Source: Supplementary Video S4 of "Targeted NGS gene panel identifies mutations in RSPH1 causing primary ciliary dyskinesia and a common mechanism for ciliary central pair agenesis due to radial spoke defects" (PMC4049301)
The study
The authors sequence a panel of candidate genes in people with primary ciliary dyskinesia (PCD), an inherited disease of motile cilia, then examine airway cilia from patients by electron microscopy, immunofluorescence and high-speed video.

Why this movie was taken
It is part of the description of ciliary motility in patients with variants in RSPH1, which encodes a homolog of a Chlamydomonas radial spoke head protein. It shows living ciliated respiratory epithelial cells from the nose of patient PCD-282 III:1, homozygous for the nonsense variant c.85G>T (p.Glu29*), seen from the top. The other supplementary movies are a side view of the same patient, side and top views of a second patient, and a side view of an unaffected control. Cells were sampled by brush or rhinoprobe and filmed at 37°C by transmitted light microscopy. Single greyscale panel, no fluorescent marker; 151 frames of 320 by 240 pixels. Frame rate, playback speed and scale are not given, and no clock is printed.

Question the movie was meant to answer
Seen from above, what is the beat pattern of this patient's cilia, and does it vary between regions?

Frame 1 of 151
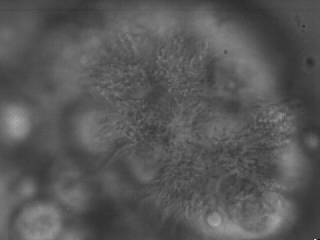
This is a brushed-off clump of nasal epithelium whose multiciliated cells face the lens, each normally carrying a couple of hundred motile cilia. In a healthy cilium, dynein arms slide nine outer doublet microtubules past one another, while radial spokes relay signals from the central pair to decide which dyneins act when. That control yields a nearly planar beat, with a stiff effective stroke and a bent recovery stroke, and neighbouring cilia coordinate to move mucus one way. RSPH1 belongs to the spoke head, and a stop at residue 29 probably leaves little or no working protein. Because the dyneins themselves should remain, the cilia may still move but with poorly guided bending; in other spoke-head defects, tips often trace circles or sweep weakly. A top view can reveal this, since a planar stroke projects as a line and a rotating one as a loop.

The patient's cells have built abundant cilia: they appear as fine stippling where shafts point toward the lens and as hair-like strands where they lean outward at the tuft margins. Smoother patches separate the tufts, perhaps non-ciliated cells or surfaces out of focus. Cilia lean differently between tufts, partly because the clump is curved. One frame cannot show whether they beat.

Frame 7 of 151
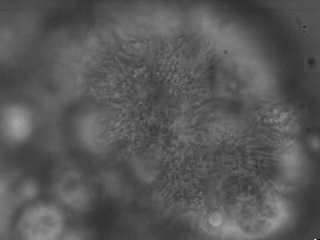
The patient's cilia are alive and moving, so the dynein motors are still bending the axonemes, as expected if the variant removes spoke-head control and spares the motors. At the lower-left margin of the clump, strands that leaned outward swing upright and now appear mostly as end-on stippling. In the tuft above the large round cell, between the right edge and this lower margin, short splayed shafts become longer, nearly parallel strands leaning toward the clump's edge. The cell bodies shift only slightly, so drift cannot explain these changes.

The lean changes progressively over successive frames, with neighbouring shafts within a tuft shifting broadly together, suggesting some local coordination. The bright cilia at the clump's edge move as well: their bright points, probably tips pointing steeply at the lens, slide outward together without lengthening into strands.

This looks like only part of a beat: the tips have not visibly returned, so planar and circular paths both remain possible. Without a frame rate, beat frequency cannot be given.

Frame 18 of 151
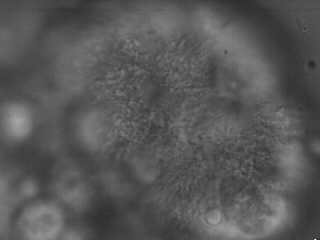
The patient's cilia are now swinging back, so the axonemes reverse their bend and beat repeatedly instead of drifting to one side. Above the large round cell, the long parallel shafts that leaned toward the clump's edge shorten progressively into stubby, hooked profiles as they rise toward the lens. The neighbouring lower-left tuft does the reverse: its end-on stippling becomes slanted strands leaning outward again, much as in frame 1. These two tufts are therefore out of phase, either through normal travelling waves of beating or because coordination between cells is poor.

In the upper tuft, shafts near the inner margin go from dots to oblique strands, and some then lie in a different direction. A lean that changes direction while the shafts stay tilted is what a rotating tip would give, probably reflecting lost spoke-head control of which dyneins act. Individual tips cannot be followed around a loop, so this is suggestive only, and a curved recovery stroke could look similar.

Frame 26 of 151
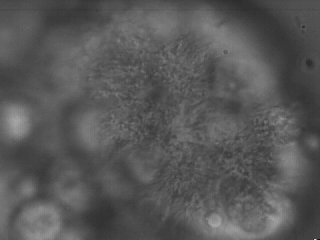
The patient's cilia keep beating, but each region is doing something different. In the tuft at the clump's outer right edge, strands that leaned outward gradually give way to rows of dots on the inner side as the cilia swing back and turn end-on. On the opposite, upper-left side, cilia go from stubby, hooked profiles to longer, nearly parallel strands leaning outward, so axonemes there are tilting while those at the right edge return.

The tuft above the large round cell, between the right edge and the lower margin, stays mostly stippled: its dots shift and regroup, but no long sweep appears. These are the cilia that leaned far outward near frame 7, so this is more likely a slow, upright part of their beat than a weak stroke. The lower-margin cilia meanwhile reach a full outward lean near frame 21 and then rise again, out of step with that neighbour. Lost spoke-head guidance could produce such variation, but travelling waves and the clump's curvature could contribute. No tip can be traced through a closed loop, so rotation remains unproven.

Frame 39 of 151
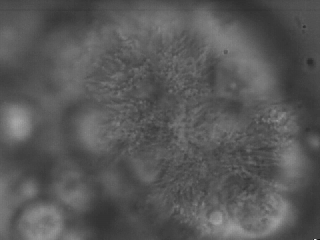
The cilia in the tuft between the right edge and the lower margin make a second large sweep, about 32 frames after their lean near frame 7, so their dyneins cycle regularly and still bend the axonemes strongly. Their end-on dots first give way to short strands on the outer side around frame 30. By frames 35 to 39 the shafts lie as long, nearly parallel strands pointing toward the clump's edge. Such a shared lean implies that neighbours still move together, probably through common orientation and fluid coupling.

Meanwhile, the lower-margin cilia go from outward-leaning strands to stubby, dotted profiles near frame 34, so neighbouring regions remain out of phase. In the upper-left tuft, the parallel strands break up into dots, then shorter shafts fanning in several directions.

The bright points among the right-edge cilia, probably tips, slid outward from about frame 5, came back nearer the lower margin, and by about frame 36 are close to where they began. Such an open, clockwise path fits the rotation expected without spoke-head guidance, though a recovery stroke that swings sideways could also open a loop.

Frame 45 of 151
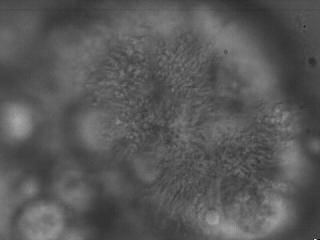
The cilia between the right edge and the lower margin now reverse their bend and return from their second large lean. Their long, parallel shafts stay leaning outward until about frame 41, then shorten over the next few frames into dots and stubby, curved profiles, so the axonemes are probably rising and bending toward the lens. Near the tuft's lower border, short shafts come to lie obliquely to the earlier strands. The return therefore may not simply retrace the outward path, as expected if bending rotates without spoke-head guidance, but a normal recovery stroke can also swing sideways.

The lower-margin cilia do the opposite, going from stubby profiles to slanted strands leaning outward. They have now leaned near frames 1, 21 and 43, whereas the neighbouring tuft leaned near 7 and 39, so the two groups probably beat at different rates and are only opposed for now. In the upper-left tuft, the fanned shafts shorten into a more even field of stubby profiles, so neighbours there still change together.

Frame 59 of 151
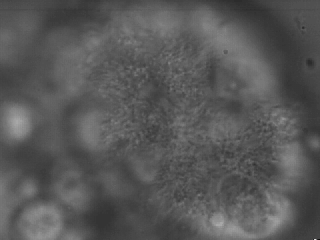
The lower-margin cilia make another full reversal, so their dyneins keep cycling. Their long strands still lean outward at about frame 47, then shorten over frames 50 to 54 into dots and stubby profiles as the shafts turn end-on. The small round body beside them moves toward the large round cell as these cilia rise, and from about frame 55 also curves inward. It made similar swings near frames 10 and 35, one for each lower-margin beat, so the cilia or the flow they drive probably push it. The larger cells only rock slightly.

The tuft between the lower margin and right edge stays stippled throughout, its dots regrouping without another long outward sweep. Both tufts now look upright together, as expected if they beat at different rates and drift in and out of step.

That tuft's prolonged end-on appearance resembles its upright phase around frames 18 to 30. It could be a slow part of the beat, or small circling of poorly guided tips, but no tip in this tuft can be followed clearly around a loop. In the upper-left tuft, coarse profiles become finer stippling, so cilia there are still changing tilt.

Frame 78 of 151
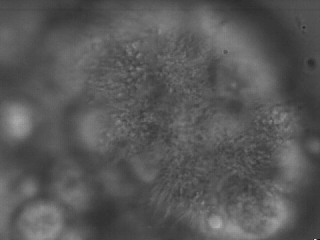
The right-edge-to-lower-margin cilia end their long upright phase with a third strong outward bend, so the prolonged stippling was probably a slow part of the beat, not continuous small circling. Short strands appear around frame 65, lie long and parallel by frames 69 to 75, then shorten toward frame 78. The lower-margin cilia lean outward by frame 69 too, but are still tilted at frame 78.

This tuft's leans fall near frames 7, 39 and 72, whereas the lower-margin cilia leaned near 1, 21, 43 and 69. Cycles of about 32 and 24 frames rule out one travelling wave of constant frequency and point to different local beat rates.

The upper-left cilia tilt more gradually from stippling into outward strands. The small round body curves inward, back and outward again, completing the third of a series of closed, counterclockwise orbits that each last about 25 frames and have left it near its starting place. Its rhythm matches the lower-margin cilia, so these probably stir it round, as rotating cilia or staggered planar strokes both could.

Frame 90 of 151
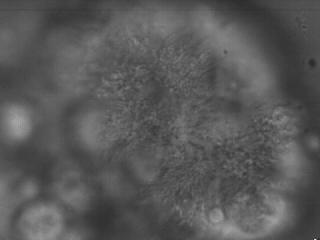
The patient's cilia complete another return, with the tufts between the right edge and the lower margin and at the lower margin rising almost in step. In the first, strands give way to dots and short, curved profiles by frames 80 to 84. The lower-margin cilia follow within a few frames, their long outward strands becoming stubby, hooked profiles near frame 84. Being in step here and opposed near frame 43 fits two tufts keeping different rates with weak coupling between cells.

The first tuft then stays mostly end-on to frame 90, as it did after its earlier returns, so the long upright phase seems to be a recurring part of this beat. The lower-margin cilia wait less: many of their inner shafts are already slanting outward again by frames 88 to 90. Upper-left shafts swing back at about frames 80 to 84 and stay stubby and hooked to frame 90.

The small round body moves inward along another arc of its repeated orbit as the lower-margin cilia rise, much as it did near frame 60, so the beat or its flow probably carries it. Curved profiles could be bent recovery strokes or tilted, rotating shafts.

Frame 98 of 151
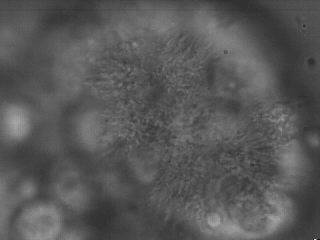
The patient's cilia bend outward again across most of the clump, but each region heads its own way. The lower-margin shafts are already slanted and lengthen to a full lean by about frame 94. The upper-left shafts follow around frames 94 to 96. In the tuft between the right edge and lower margin, strands appear first beside the bright right-edge cilia at about frames 94 to 96, and fan into long, parallel shafts by frames 97 to 98, with the uppermost cilia also lengthening outward. Opposite sides therefore sweep apart, so their beats would probably not combine into one flow. Misaligned beat axes between cells could cause this, though the clump's curvature and brushing may exaggerate it.

The right-edge-to-lower-margin tuft has now leaned near frames 7, 39, 72 and 98, a fairly steady repeat. Most regions leaning together is a momentary match, since the lower-margin cilia have gone through more beats in the same time. The small round body moves outward with the lower-margin swing, completing another counterclockwise lap, as expected if ciliary strokes or their flow stir it round.

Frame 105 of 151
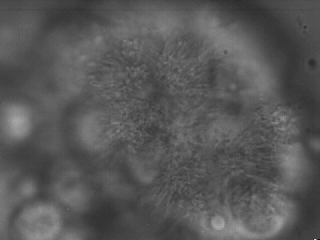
The cilia between the right edge and the lower margin stay strongly bent outward for the whole interval, with most shafts holding nearly the same heading toward the clump's edge, changing by only a few degrees. From about frame 102 one long strand stands out along the tuft's lower border, tipped toward the lower margin. A steady shared heading fits the held end of a back-and-forth stroke better than shafts sweeping round while tilted. The oblique strand may be one or more cilia with a different orientation, or mucus.

The lower-margin cilia are already leaving their outward lean, their long strands shortening into hooked profiles, while the outer upper-left shafts stay fanned and only those nearer the clump's middle look dotted. The regions that leaned together near frame 98 are therefore separating again, as expected if coordination between cells is loose. The small round body swings toward the large round cell and slightly outward, farther than the surrounding cells, on a wider lap than before, so local flow or ciliary contact probably carries it.

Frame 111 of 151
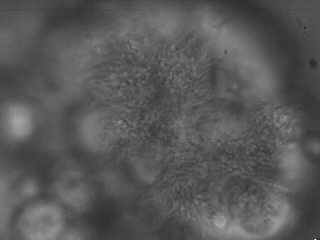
The patient's cilia between the right edge and the lower margin now end their long outward bend, and the return crosses the tuft in order. Shafts nearest the bright right-edge cilia shorten into dots by about frames 107 to 109, while those farther out and toward the lower margin stay long until about frame 110. Such a graded delay suggests that neighbours still coordinate locally, probably through fluid coupling. Returns near frames 13, 45, 78 and now 110 support a steady cycle of about 32 frames, so the dyneins here keep regular time.

The long strand along the tuft's lower border stays put as neighbouring shafts rise. It could be a late-returning cilium, a mucus strand or a cell edge, so it is weak evidence about the beat path.

The lower-margin cilia turn stubby sooner, by about frame 108, and the small round body edges inward again. Upper-left shafts also shorten, into coarse dots inside and short strands at the margin.

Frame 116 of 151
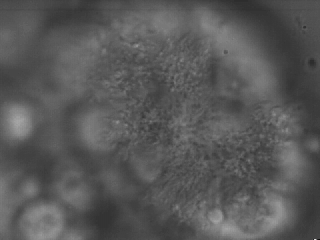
The patient's cilia between the right edge and the lower margin are now in the upright part of their cycle, but they do not simply stand still. Dots near the right edge persist, while at the tuft's lower border short shafts come to lie steeply oblique to the earlier outward lean from about frame 113. A similar oblique return appeared near frame 45, so these axonemes probably have a recurring sideways component, as rotation would give. A recovery stroke swinging sideways still fits, because no tip in this tuft clearly closes a loop.

The long strand along that border fades by about frames 114 to 116, a few frames after its neighbours rose, so it was probably one or more late-returning cilia.

The lower-margin cilia lean outward again by frame 113, while the upper-left shafts become coarse dots and hooks, so these regions are again out of phase. The small round body swings inward and back along the same side of its orbit that it followed near frames 64 and 88. It is therefore carried round at the lower-margin rhythm, with a lag, instead of following each outward stroke.

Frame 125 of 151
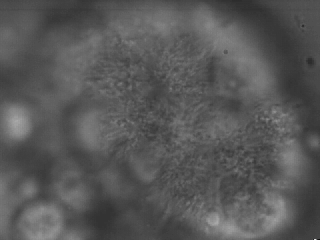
The upper-left cilia begin a new outward bend, while the lower-margin cilia start to leave theirs. Until about frame 119 the upper-left shafts are hooked or stubby, and by frames 121 to 122 they are mostly dots. They then fan outward, and by frame 125 lie as longer strands. The adjoining uppermost cilia lengthen toward a different edge, so these neighbours again sweep apart, which would make a poor shared flow if those are effective strokes.

The lower-margin shafts hold their outward lean to about frame 122, then begin to shorten, with some still slanted at frame 125. Their leans have been fullest near frames 1, 21, 43, 69, 94 and 120, about every 24 frames. The stippled tuft toward the right edge, still upright here, repeats about every 32. Upper-left outward swings near 20, 47, 70, 95 and 122 come about every 26. Each region probably keeps its own rhythm, with only weak coupling between cells.

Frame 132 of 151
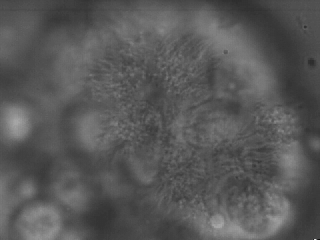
The cilia between the right edge and the lower margin start another strong outward bend, so their dyneins have gone through a further cycle. They are still mostly dots and short hooks to frame 127. Strands appear first beside the bright right-edge cilia at about frame 129, then spread across the tuft, which is long and nearly parallel by frames 131 to 132. The lean near frame 96 and the return near frame 110 began on the same side, so a local wave probably crosses this tuft in a consistent direction. With earlier leans near frames 7, 39, 72 and 98, the rhythm of about 32 frames holds, and the lean again points to the same side, which favours a back-and-forth stroke here over wide circling; small loops remain possible.

The lower-margin cilia do the opposite: some stay slanted to about frame 127, then become dots. The uppermost cilia lengthen outward, while those beside the pale round cell on the opposite side of the clump shorten, so regional phase differences persist.

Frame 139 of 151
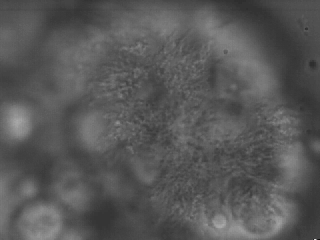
The cilia between the right edge and the lower margin reverse their bend again, after returns near frames 13, 45, 78 and 110, so their dyneins keep a roughly regular rhythm. Long, parallel shafts persist to about frame 135. By frames 138 to 139 those beside the bright right-edge cilia have shortened into dots and short, curved profiles, as before, while many nearer the large round cell still lean outward. A long oblique strand reappears along the tuft's lower border around frames 134 to 138, at about the same phase as near frame 105. This supports late-returning cilia over a fixed structure, and suggests a repeatable sideways lean at that border, which rotation or a normal recovery stroke could produce.

The lower-margin cilia start tilting outward by frames 138 to 139, roughly 25 frames after their last lean began, so their faster local rhythm still holds. Upper-left shafts shorten from strands into dots by frame 135, then coarse, hooked profiles, and the uppermost shafts shorten later. Neighbouring regions therefore remain loosely timed.

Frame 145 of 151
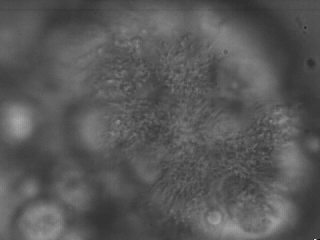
The cilia between the right edge and the lower margin now finish their return and enter the long upright phase that has followed each return. Some outer shafts stay elongated to about frame 141, and dots fill the tuft by frames 143 to 145. At the tuft's lower border, short, wavy shafts lie oblique to the earlier lean from about frame 142 while the long strand fades, about 30 frames after the same sequence near frames 113 to 116. The sideways component therefore looks repeatable, though rotation and a sideways recovery stroke still fit equally well.

The lower-margin cilia do the opposite, extending into slanted outward strands by frame 145. The small round body moves inward and sideways once more, on about its sixth lap of a closed, counterclockwise orbit. A whole orbit at the local beat rhythm shows that the cilia probably stir it round without carrying it away, whether by flow or by touch. The upper-left and uppermost shafts become dots and stubby profiles.

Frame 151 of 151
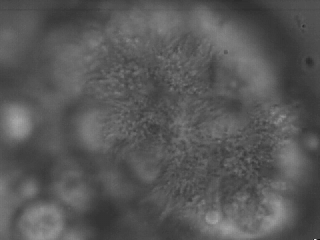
The upper-left and uppermost cilia begin another outward bend, while those between the right edge and lower margin stay in their long upright phase. Upper-left stubby profiles lengthen from about frame 147 into strands fanning outward by frames 149 to 151, about 26 frames after their last bend began. The uppermost shafts lengthen toward a different edge and those beside the pale round cell on the opposite side also extend, so the regions again diverge. The stippled tuft only regroups its dots, which could be small circling or slow upright movement.

At the lower margin, many inner shafts shorten into dots and stubby profiles by frame 151, while a few at the border stay long, so the return is probably uneven.

Seen from above, then, these cilia beat repeatedly, with local coordination but regional differences in direction and rhythm. That fits dynein motors working under poor spoke-head control. The path differs too: bright points at the right edge have gone round open, clockwise loops in several beats, while the neighbouring tuft mainly swings out and back along one heading. Tissue curvature may add to this variation.

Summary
Each multiciliated cell drives its cilia with dynein motors that slide microtubule doublets. Radial spokes, whose heads include RSPH1, normally help decide which dyneins act, giving a planar stroke. In this patient the stop at residue 29 probably removes RSPH1, yet the cilia beat throughout: shafts alternate between end-on dots and long leaning strands. The tuft between the right edge and lower margin leaned strongly outward around frames 7, 39, 72, 104 and 136, about every 32 frames, with long upright phases between (about 18–30, 50–63, 82–94, 113–127 and 143–151). Lower-margin cilia leaned most near frames 1, 21, 43, 69, 94, 120 and 147, about every 24 frames. These two groups therefore drifted in and out of step: opposed at frames 7 and 39–43, both upright near 58, leaning together near 70 and 98, and opposed again near 132. Upper-left cilia swung outward near frames 20, 47, 70, 95, 122 and 148, about every 26, while the uppermost cilia leaned toward a different edge. Neighbours within a tuft moved broadly together. The whole specimen also rocked slightly about every 32 to 34 frames; the cilia may drive this, but vibration cannot be excluded. Real beat frequency is unknown.

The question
The movie answers this largely, though not for every cilium. Beating clearly varies between regions in direction, timing and rhythm: frames 39–45 show opposed tufts, frames 97–98 and 125 show divergent leans, and local cycles last about 24 to 32 frames. The path varies as well. Bright points at the right edge, probably tips, repeatedly followed open, clockwise loops (for example frames 5–36 and 51–80), which slight rocking of the clump does not explain. In the neighbouring tuft, leans returned to the same side with a nearly constant heading, so its stroke looks mainly back-and-forth, with oblique shafts during some returns (45, 113–116, 142–145). Elsewhere small dot movements are too close to the clump's rocking to call. Circular instead of planar beating is reported in patients with RSPH1, RSPH4A or RSPH9 variants, and tracheal cilia of Rsph4a-deficient mice rotate clockwise [PMC7147805]. The right-edge loops fit that, but a recovery stroke that swings sideways, seen obliquely on a curved clump, could also open a loop. The study's control movie is a side view, so this movie cannot show that the variant causes the variation.

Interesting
First, neighbouring tufts keep different rhythms, about 24 versus 32 frames, through five to seven leans each. This could mean cell-autonomous beat rates with weak coupling between cells. Confidence is fairly high for the difference and low for its cause. Longer high-speed recordings with frequency maps, compared with control tissue, would test it.

Second, bending crossed the right-edge-to-lower-margin tuft in order, starting beside the bright right-edge cilia (outward near 94–98 and 129–132, returning near 107–110 and 138–141). Local metachronal coordination may therefore survive probable spoke-head loss, through fluid coupling. Confidence is moderate. Phase maps, and raised viscosity to alter the coupling, would test it.

Third, the small round body made nearly six closed, counterclockwise orbits, about one per lower-margin beat, and ended close to where it began. These cilia may stir fluid round with little net transport. Confidence is moderate for the coupling but low for transport, since the body could be attached or touched by cilia. Tracer beads above the cells, compared with controls and with RSPH1-restored patient cultures, would measure net flow.

